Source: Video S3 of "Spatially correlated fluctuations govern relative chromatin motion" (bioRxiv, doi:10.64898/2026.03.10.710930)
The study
The authors track pairs of labelled DNA loci in living fruit fly embryos and mouse embryonic stem cells, and compare how they move relative to each other with polymer models.

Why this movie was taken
It is an example of the tracking of two allelic copies of the Krüppel (Kr) gene, on separate chromosomes, in a Drosophila melanogaster embryo at nuclear cycle 14. The alleles carry MS2 and MS2-PP7 stem loops, RNA tags that mark sites of transcription as spots. Two-photon imaging; this movie shows only the 920 nm channel, in grey, lightly contrasted. Stacks had 12 planes 1 µm apart; whether this view is a projection is not stated. The red outline is the tracked nucleus. The orange and blue dots with trailing lines are not explained; they are probably the tracked positions of the two alleles. Frames about 10 s apart; printed clock 8.66 to 40.50 min, its zero not stated. Scale bar 2 µm.

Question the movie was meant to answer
How do the two labelled loci in one nucleus move, individually and relative to each other, over time?

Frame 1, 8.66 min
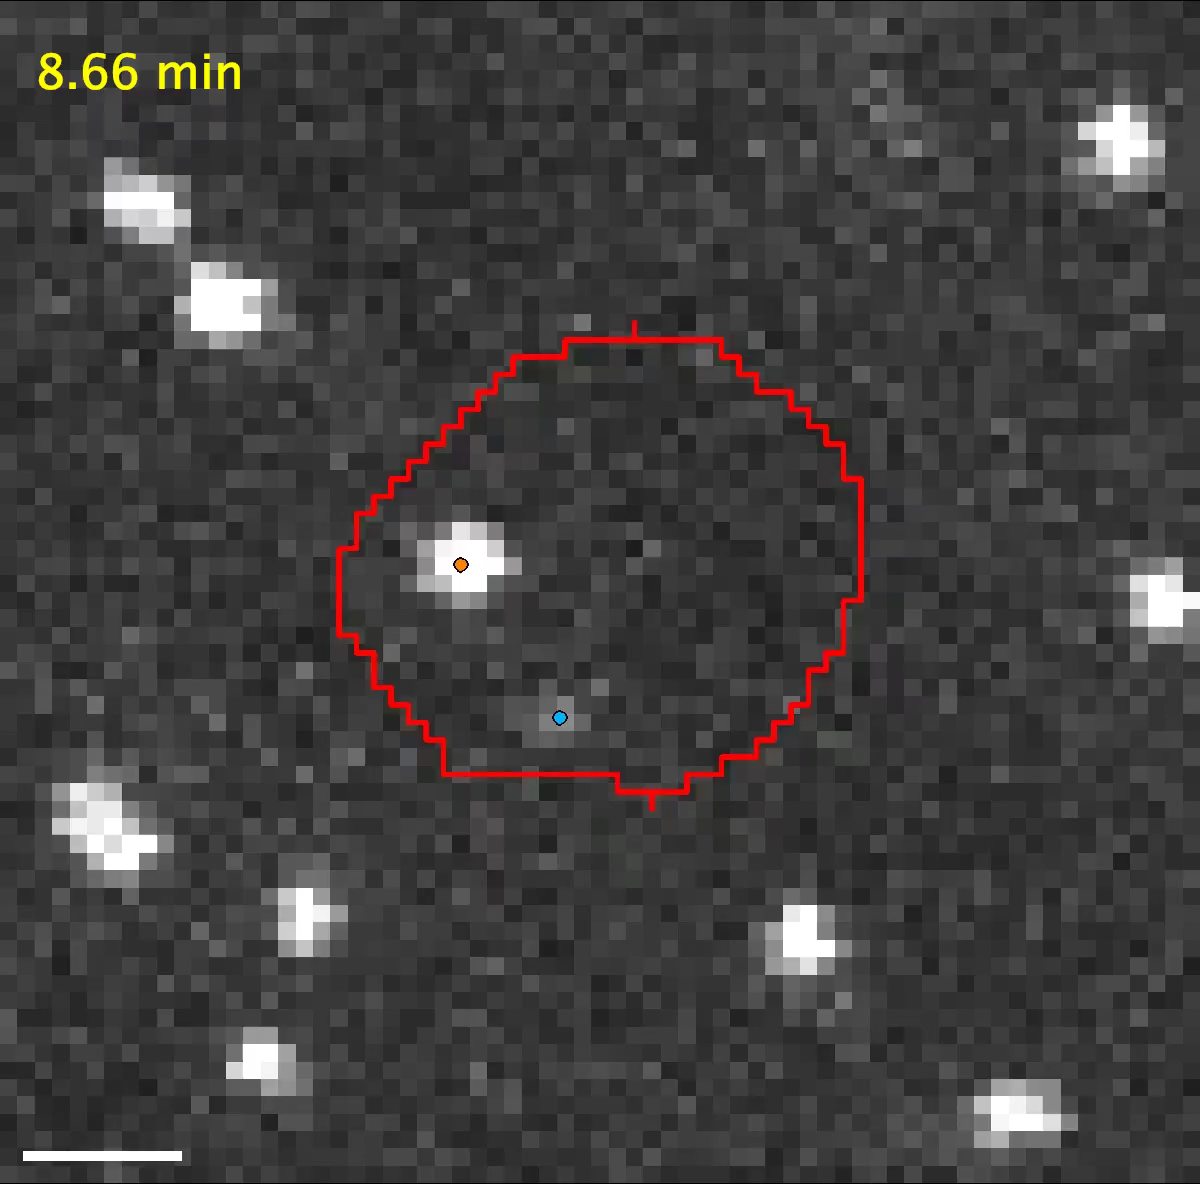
Each nucleus in this cycle 14 Drosophila embryo carries two copies of Krüppel, a gap gene that patterns the middle of the body, on separate homologous chromosomes. RNA polymerases moving along a tagged allele make nascent transcripts whose stem loops gather fluorescent coat protein, so a spot marks the gene only while it is being transcribed, and its brightness roughly reports how much RNA is attached. Each locus is a short segment of a long, crowded chromatin polymer, jostled by thermal and active forces but held back by its own chromosome and the nuclear envelope. The experiment follows the two alleles to ask how each wanders and whether their separation changes; in flies, homologues can also pair, and the share of paired nuclei rises over the first hours of development [PMC8294847].

At 8.66 min, the alleles in the outlined nucleus, about 6 to 7 µm across, lie unpaired, roughly 2.3 µm apart in the image plane; any depth difference is not visible here. One allele is transcribing strongly, while the other is barely above background. It may be less active, or its tag may be weaker; the view appears to project the whole stack, so a small depth shift is a poorer explanation. Surrounding nuclei show bright Krüppel spots too, so the gene is already on across this patch of embryo.

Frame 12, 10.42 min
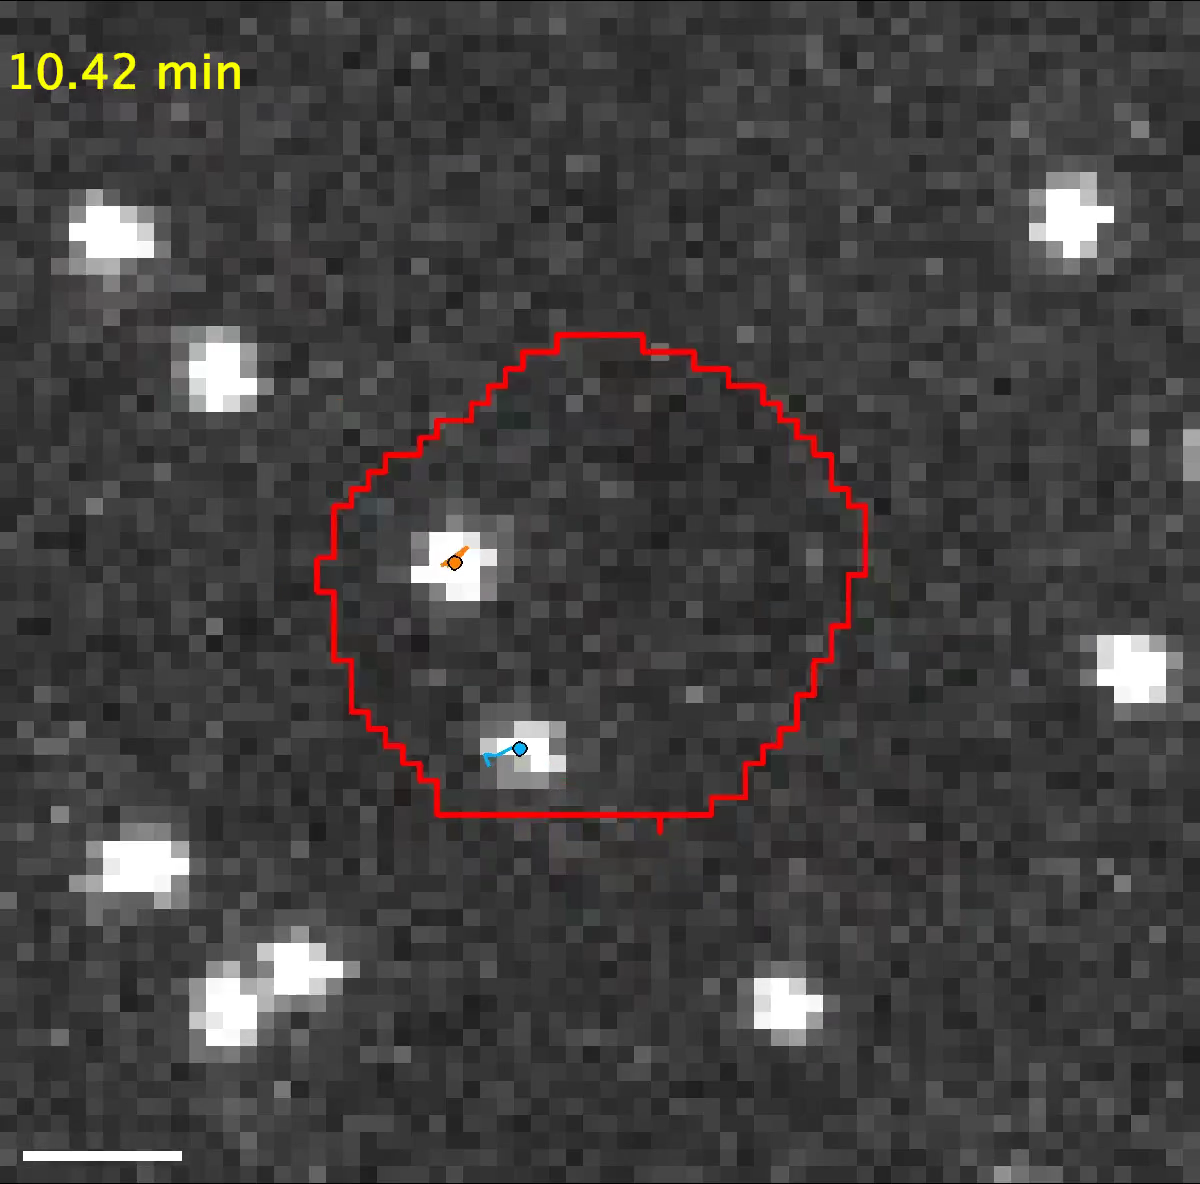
The second Krüppel allele becomes clearly visible as an active transcription site. It rises from barely above background to a bright spot in about the first minute, then stays bright through 10.42 min. Polymerases are probably loading onto it in quick succession, so tagged nascent RNA accumulates. A fixed tag difference alone now seems a weak explanation for its earlier dimness.

The two loci remain unpaired while jittering at each time step. Their in-plane separation varies between about 2.2 and 2.8 µm and is about 2.5 µm now, with no sustained approach. The long-active allele keeps doubling back over a few tenths of a micrometre, as expected for a chromatin segment pulled back by its chromosome. The newly bright allele wanders farther, near the nuclear edge. Spots in neighbouring nuclei often shift together with both alleles, because the view is re-centred on the tracked nucleus; these small shared steps are not chromatin motion. The vector between alleles removes them, but not nuclear rotation.

In the nucleus below and to the left, two active loci draw together from about 2 to 1 µm, so alleles elsewhere can approach within a minute or two.

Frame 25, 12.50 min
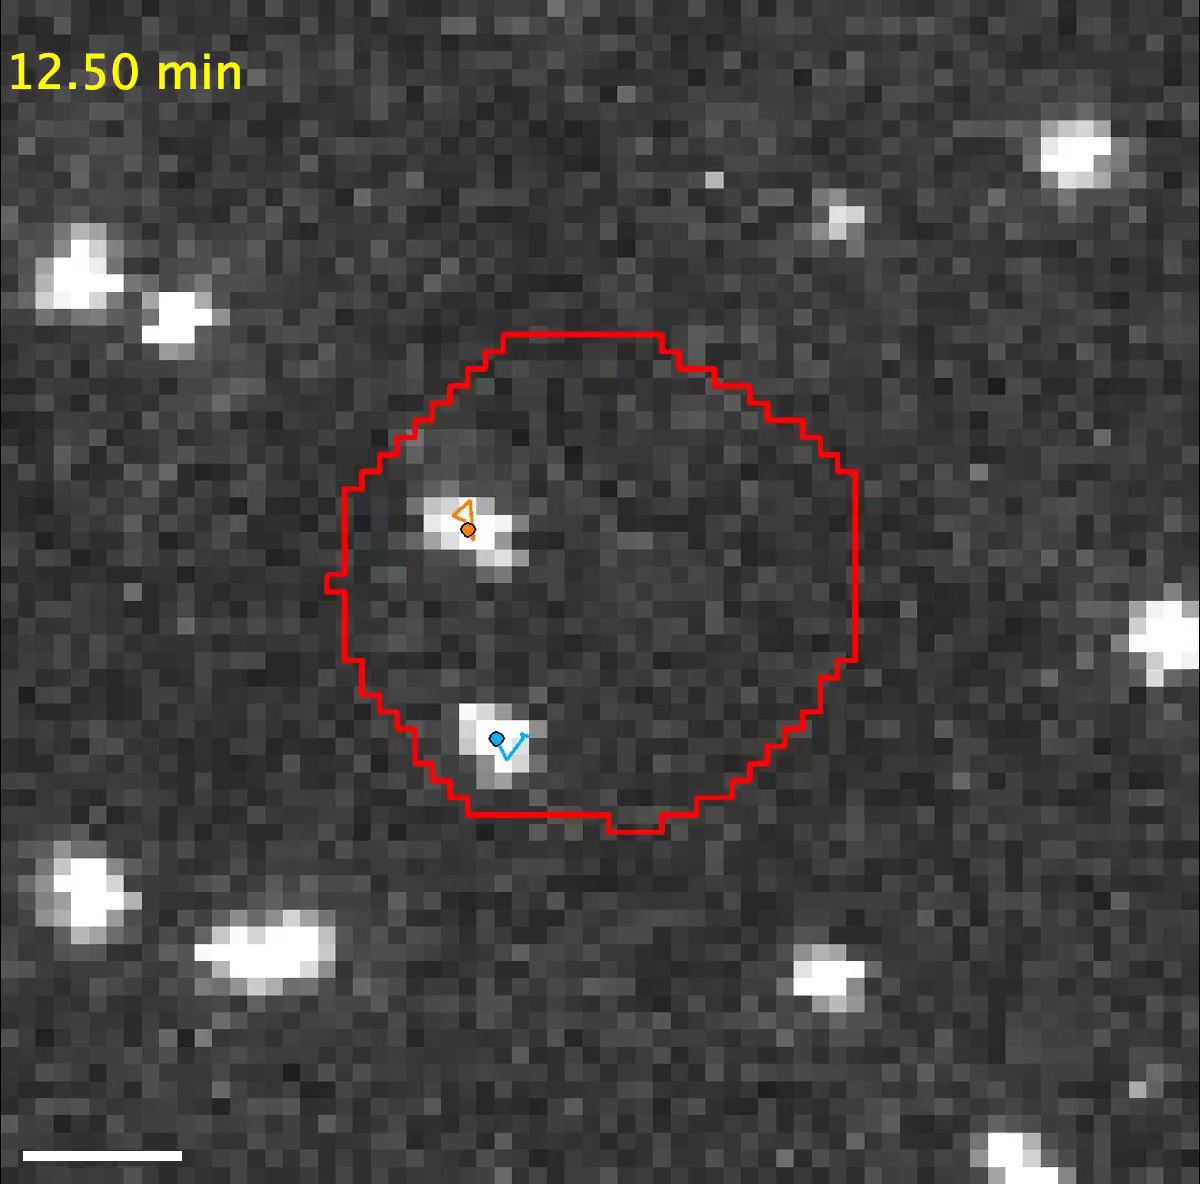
Both Krüppel alleles keep transcribing and stay unpaired. Their in-plane separation fluctuates, stretching from about 2.5 to nearly 3.2 µm by 12.18 min, then falling back to about 2.7 µm within 20 s. This quick reversal suggests the two chromatin segments jiggle around held-apart positions rather than being steadily drawn together or driven apart. Each locus roams only about half a micrometre and repeatedly doubles back, so the wider wandering of the newly bright allele noted earlier has not persisted.

In the upper left neighbouring nucleus, two active loci, probably its two alleles, move from about 2 µm apart to overlap around 11.9–12.2 min, then separate to about 1.3 µm by 12.50 min. In the lower left nucleus the approaching pair stays within about 1.4 µm and fuses into one elongated spot. Proximity therefore need not mean stable pairing, although loci can also overlap at different depths. A faint spot in the upper right nucleus brightens from 11.86 min, perhaps its second allele switching on.

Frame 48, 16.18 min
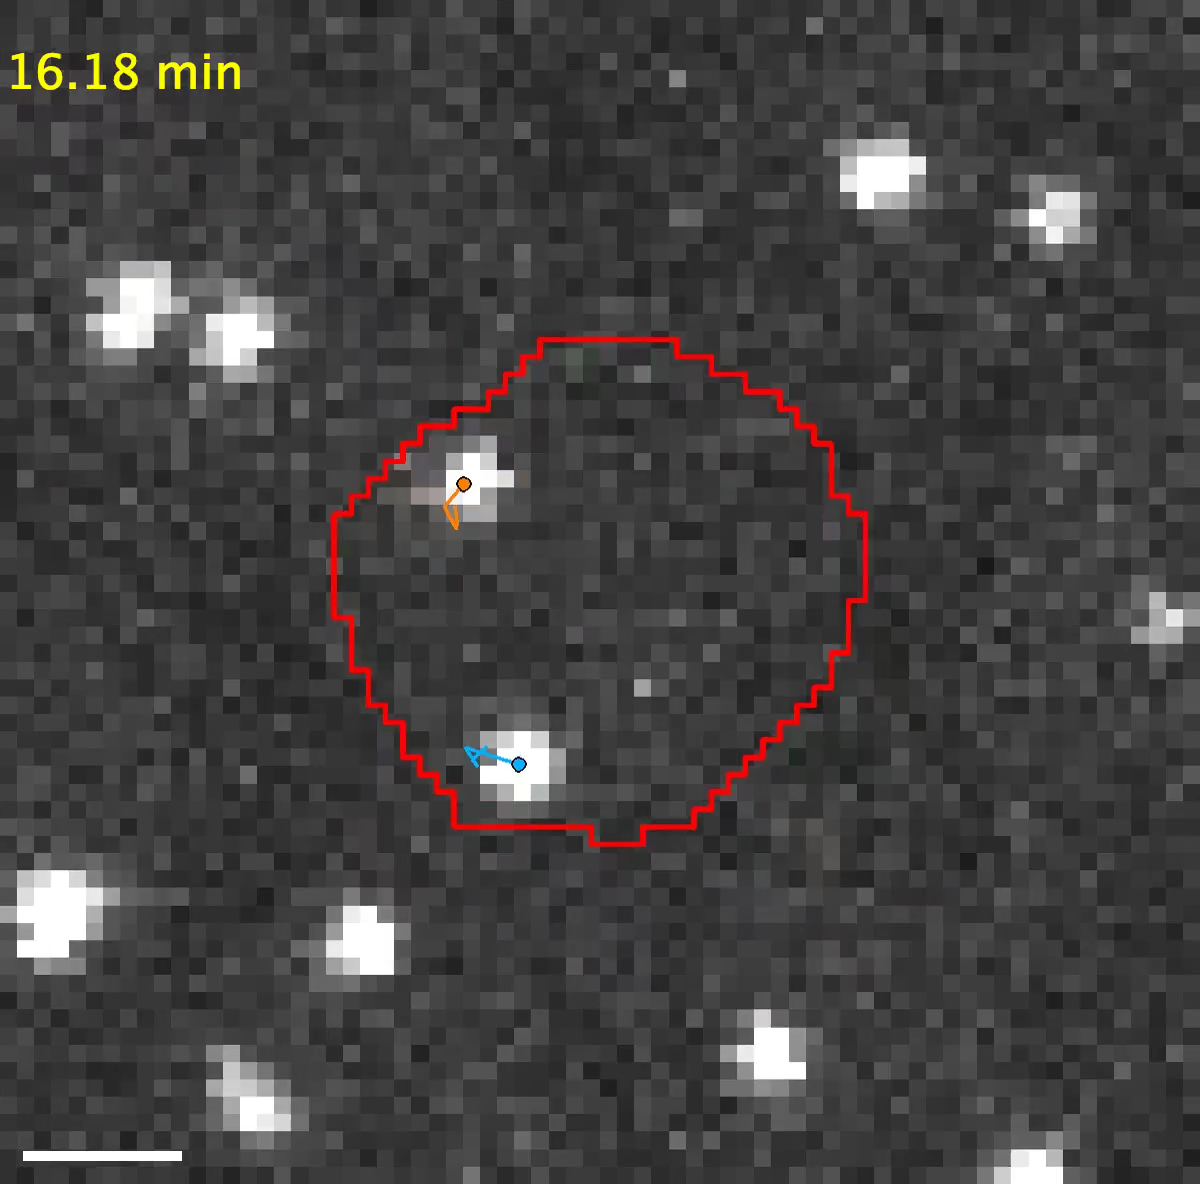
The two Krüppel alleles explore a wider range of separations while both keep transcribing, so neither locus is tightly anchored. They close from about 2.7 to 2.1 µm by 13.14 min, then spread to about 3.6 µm by 16.18 min, the widest in-plane distance so far. Most of this comes from one allele, which dips toward its partner and then shifts about 1.4 µm back toward the nuclear edge, farther than the half-micrometre roaming noted earlier. The other makes a step of about 0.5 µm just before 16.18 min. Slow relaxation of long chromatin stretches probably adds drift to the fast jitter; nuclear tilting could also change the projected distance.

The wandering allele dims from about 13.3 min to roughly half its brightness, is faintest near 14.4 min and recovers only gradually by about 16 min, while its partner brightens slightly. A change this slow and confined to one allele fits a lull in polymerase loading better than a focus change.

In the lower left nucleus, the two probable alleles stay within about 1 µm until about 14.6 min, then separate to about 2.4 µm, so this closeness of some three minutes was transient. The upper right spot that had begun to brighten stays bright, supporting sustained activation.

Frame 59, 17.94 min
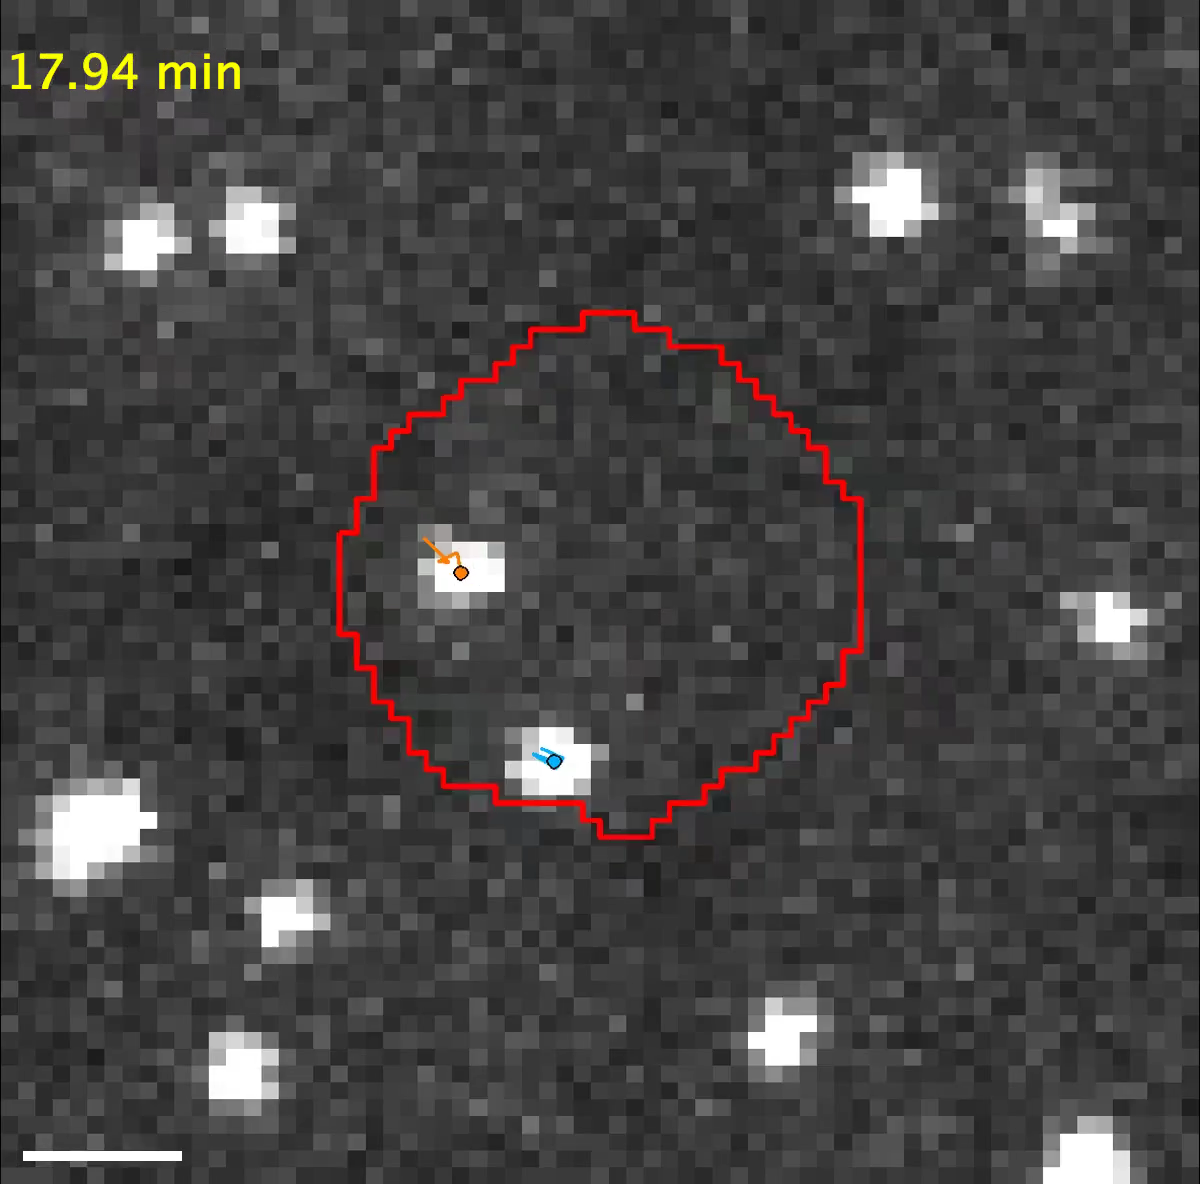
The Krüppel alleles draw back toward each other, so the 3.6 µm separation was a passing stretch rather than the start of lasting divergence. Their in-plane distance holds near 3.5 µm at first, falls to about 3.0 µm by 16.98 min, hovers there, then reaches about 2.65 µm, back within the earlier range.

Most of the closing comes from the upper allele, which zigzags about 1.1 µm away from the nuclear edge, while its partner drifts about 0.4 µm along the opposite part of the nuclear margin. This fits a locus whose fast jitter rides on slower relaxation of its chromatin chain, without needing a force that pulls homologues together. Both also shift the same way around the nuclear centre, so some nuclear rotation may contribute; rotation within the plane would not shorten the distance, though tilting could.

Both stay bright, so a micrometre-scale excursion is compatible with continued transcription. The neighbouring alleles that overlapped earlier remain about 2 µm apart, still unpaired.

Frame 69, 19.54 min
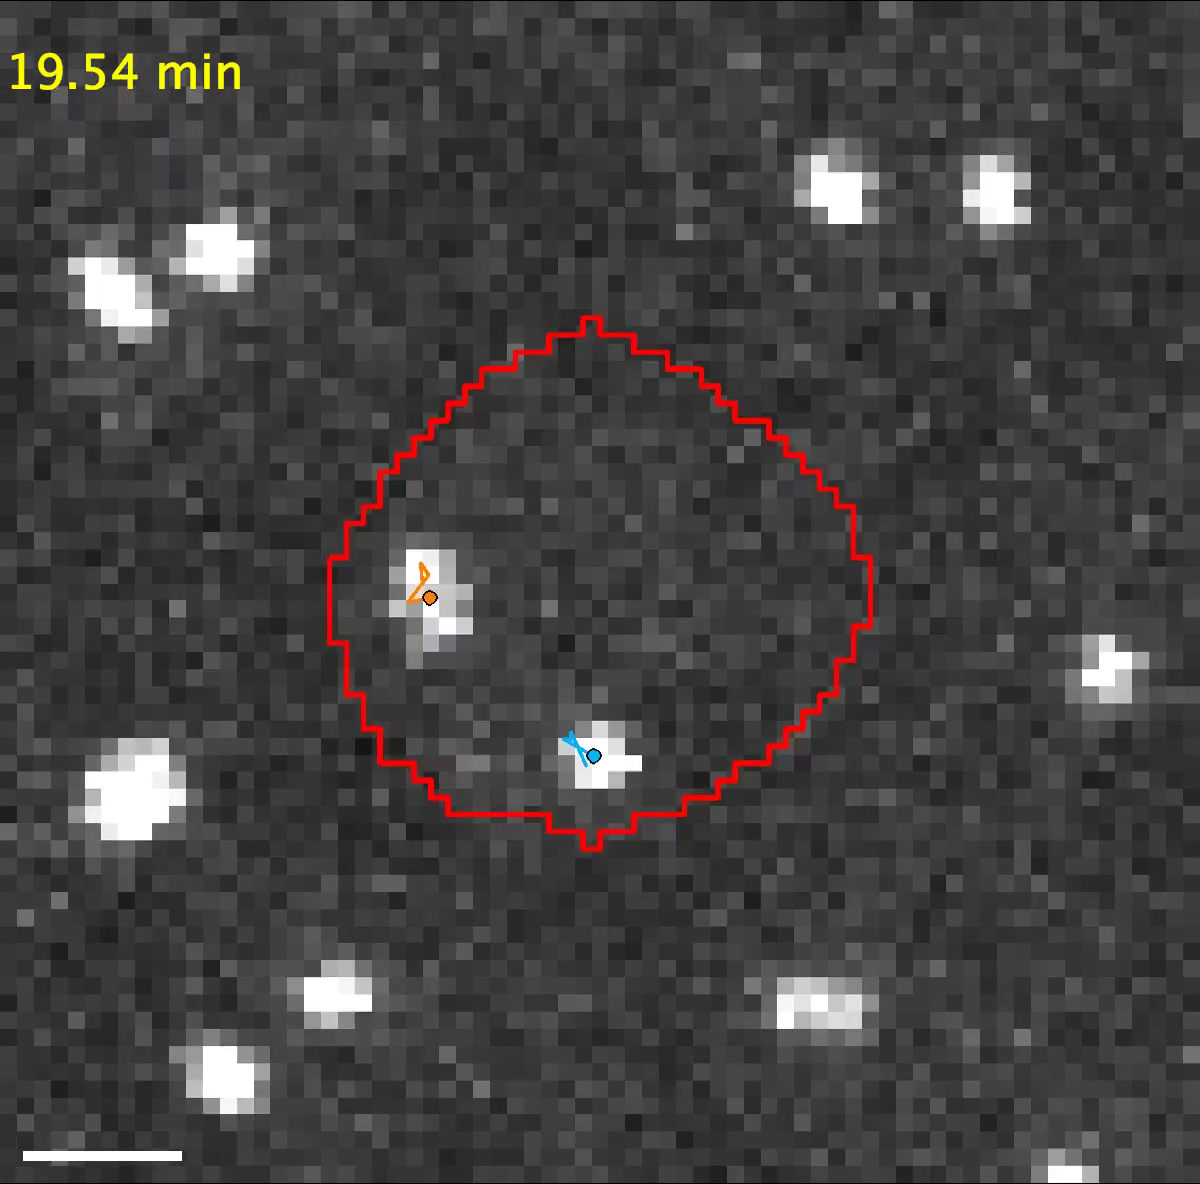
The Krüppel alleles keep fluctuating around a held-apart arrangement while both remain transcribed. The closing noted earlier continues only to about 2.25 µm at 18.26 min; by 18.74 min the loci have sprung back to about 3.05 µm, then settle near 2.8–2.9 µm. The lower allele makes most of this jump, moving roughly 0.6 µm in 20 s, while its partner roams within about half a micrometre. Such a fast reversal fits chromatin recoiling within its chain better than progressive pairing.

The line joining the alleles also turns by about 20°, so nuclear rotation may contribute alongside independent locus motion. A neighbouring probable pair stretches from about 2 to 2.6 µm, then closes to about 1.4 µm within 40 s, so large swings are not peculiar to this nucleus.

One neighbouring spot splits briefly into two lobes, and the upper allele is elongated at 19.54 min. These could be separating sister chromatids, or motion during acquisition of the stack.

